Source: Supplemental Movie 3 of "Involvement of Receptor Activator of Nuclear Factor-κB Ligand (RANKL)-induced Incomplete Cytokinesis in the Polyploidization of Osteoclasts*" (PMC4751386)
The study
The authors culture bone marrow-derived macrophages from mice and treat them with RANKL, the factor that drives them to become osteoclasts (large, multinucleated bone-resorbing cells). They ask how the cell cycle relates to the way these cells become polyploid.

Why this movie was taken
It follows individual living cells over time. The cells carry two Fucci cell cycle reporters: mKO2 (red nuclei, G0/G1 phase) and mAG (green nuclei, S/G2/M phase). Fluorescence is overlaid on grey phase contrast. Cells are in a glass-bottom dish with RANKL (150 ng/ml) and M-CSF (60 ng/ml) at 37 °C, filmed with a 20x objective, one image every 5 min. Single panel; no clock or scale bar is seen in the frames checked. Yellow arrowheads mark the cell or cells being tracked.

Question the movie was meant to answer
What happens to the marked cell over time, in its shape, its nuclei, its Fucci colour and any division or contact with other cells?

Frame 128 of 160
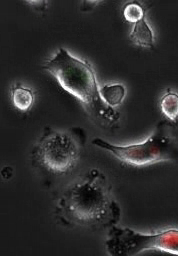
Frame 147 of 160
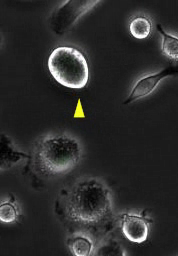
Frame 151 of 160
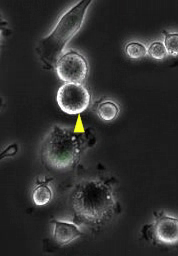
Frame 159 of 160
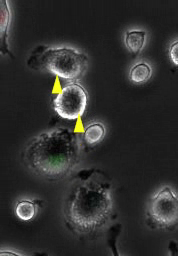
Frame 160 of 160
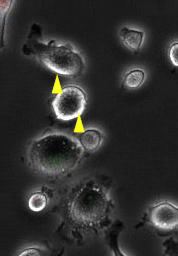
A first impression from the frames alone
An apparently binucleate cell divides with one furrow into two similar-sized cells that separate. After the first division reverses, two matched mAG patches are seen (128, 137, 141). Both disperse as the cell rounds, one waist forms (150), two similar spheres follow (151), and they stay apart to 160. It is established that a cell with extra centrosomes can cluster them into a bipolar spindle, so one furrow here suggests that both chromosome sets were pooled. A binucleate stage would then become mononucleate daughters of higher ploidy that keep cycling, so counting nuclei would miss this ploidy history. Spindle form, nuclear number and ploidy of the daughters are inferred.

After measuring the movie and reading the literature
A two-nucleus bone-cell precursor divides into two cells
One mouse osteoclast precursor that failed its first division and then appeared to hold two nuclei later divided into two similar cells, which is what the authors made this movie to show and already report.

First, what is untested. That two chromosome sets were pooled on a clustered bipolar spindle needs spindle-pole, DNA and daughter-nucleus evidence, which this movie lacks. The daughters show no nuclear signal before the clip ends, about an hour after cleavage, so "keep cycling" is unsupported too.

What is seen, in one cell, is real. A large RANKL-treated macrophage rounds, forms one waist at frame 62 and is one body again from 66. Followed in sampled frames, it shows no merger. From 128 to 145 it carries two green (S/G2/M) patches. The valley between them is at background in nine of 18 frames, which favours two nuclei over one lobed nucleus. The patches are matched in size at 137-141 but unequal at 133-136. Green fades as the cell rounds (145-147), one waist forms at 150 and two spheres follow at 151. Area ratios are 0.95-1.12 in clean frames and up to 1.27 where debris or the arrowhead interferes. The upper daughter flattens at 159-160, still beside its sister.

Among three marked two-nucleus mitoses in Movies 1, 3 and 4, two ended as two cells and one re-merged after a single furrow. The Movie 4 furrow itself was not seen in sampled frames. An unmarked Movie 1 cell also splits, but runs off-frame. One furrow therefore guarantees neither two cells nor one nucleus per daughter. In other binucleate cells, bipolar anaphase was a minority outcome (20-30%), and some multipolar anaphases gave daughters with several nuclei.

This is the result the movie was made to show. The paper states that some binucleated cells "ultimately succeeded in undergoing cytokinesis and formed mononucleated polyploid cells", citing Movie 3 and Fig. 4B, which prints this cell; the supplement legend agrees. It also argues that mononucleate cells include polyploid ones. Bipolar division of binucleate cells is known elsewhere. Nothing observational is new.

Two cautions remain. The clip is not 5 min per frame: 88 frames between waists equal 132 figure intervals. And in the one daughter that could be followed (Movie 4), the red signal is bilobed in 46% of 71 frames, against 14% of similar-sized nuclear detections, or 28% when brightness-matched, yet it never separates. That is one cell with repeated frames: a caution about "mononucleated", not a finding.

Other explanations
1. One lobed nucleus before mitosis: about 5%. For: no histone label; valley only partial in 9 of 18 frames. Against: valley at background over nine frames, patches up to 22 px apart, preceding reversed division.
2. Two parallel spindles, or a multipolar anaphase grouped into two cells, giving one or both daughters two nuclei: about 25-30%, inferred. For: in DLD-1 and RPE-1 p53-/- cells only about 20-30% of newly formed tetraploid cells underwent bipolar anaphase, and several anaphase poles may end in one daughter; the Movie 4 daughter is often bilobed; Movie 3 daughter nuclei are unseen. Against: one waist and similar daughters; the Movie 4 red body never has a saddle below 0.6 (0 of 71), while its mother's green nuclei did (0.16-0.37).
3. Daughters merge again after the clip: about 5-10%. For: the marked Movie 1 cell re-merged, and here the two are still adjacent at 160. Against: taper at 157-158, independent flattening, and Fig. 4B still shows two cells at 47.00 h.
4. Cell swap or fusion made the two-nucleus cell: about 3%. For: tracking used sampled frames and the cell reaches the edge. Against: large distinctive cell, no merger seen, same history in the paper.
5. Display or codec artefact: under 2%; the same patches are printed in Fig. 4B.

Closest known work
Nearest: PMC4751386, the source paper (opened): same cell, same event, same reading. Nothing observational is left as new; only the spindle mechanism is unaddressed, and the movie cannot address it.
PMC7250578 (eLife 2020, passages opened): live imaging of binucleate DLD-1 and RPE-1 p53-/- cells after drug-induced cytokinesis failure; about 20-30% bipolar anaphase, with balanced chromosome shares in bipolar divisions. Same: two-nucleus cell to two daughters. Differs: cell lines, induced failure, centrin and DNA measured.
PMC5355243 (Oncotarget 2016, passages opened): bipolar and multipolar divisions of binucleate cells after asbestos, followed by FISH; about 32-44% of binucleate cells in bipolar mitosis failed cytokinesis again. Differs in cell type and inducer.
Not opened, search results only: PMC11287020 (kinesins and centrosome clustering after genome duplication), hepatocyte ploidy reviews PMC3485502 and PMC8534039.

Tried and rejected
Artefact: the patches are not a single-frame or codec effect (128-145, and printed in Fig. 4B). The clip drops about one image in three, but the order of events is intact. Daughter size by watershed was unreliable in 151, 152, 155 and 157. The two-peak measure gave one peak or a shallow saddle (0.95-0.98) for the neighbour's green nucleus, as it should. Its use on Movie 1 is not relied on, because other green cells entered the mask, most clearly in the single-nucleus frames. Daughter nuclear number in Movie 3: no signal above background, not testable.

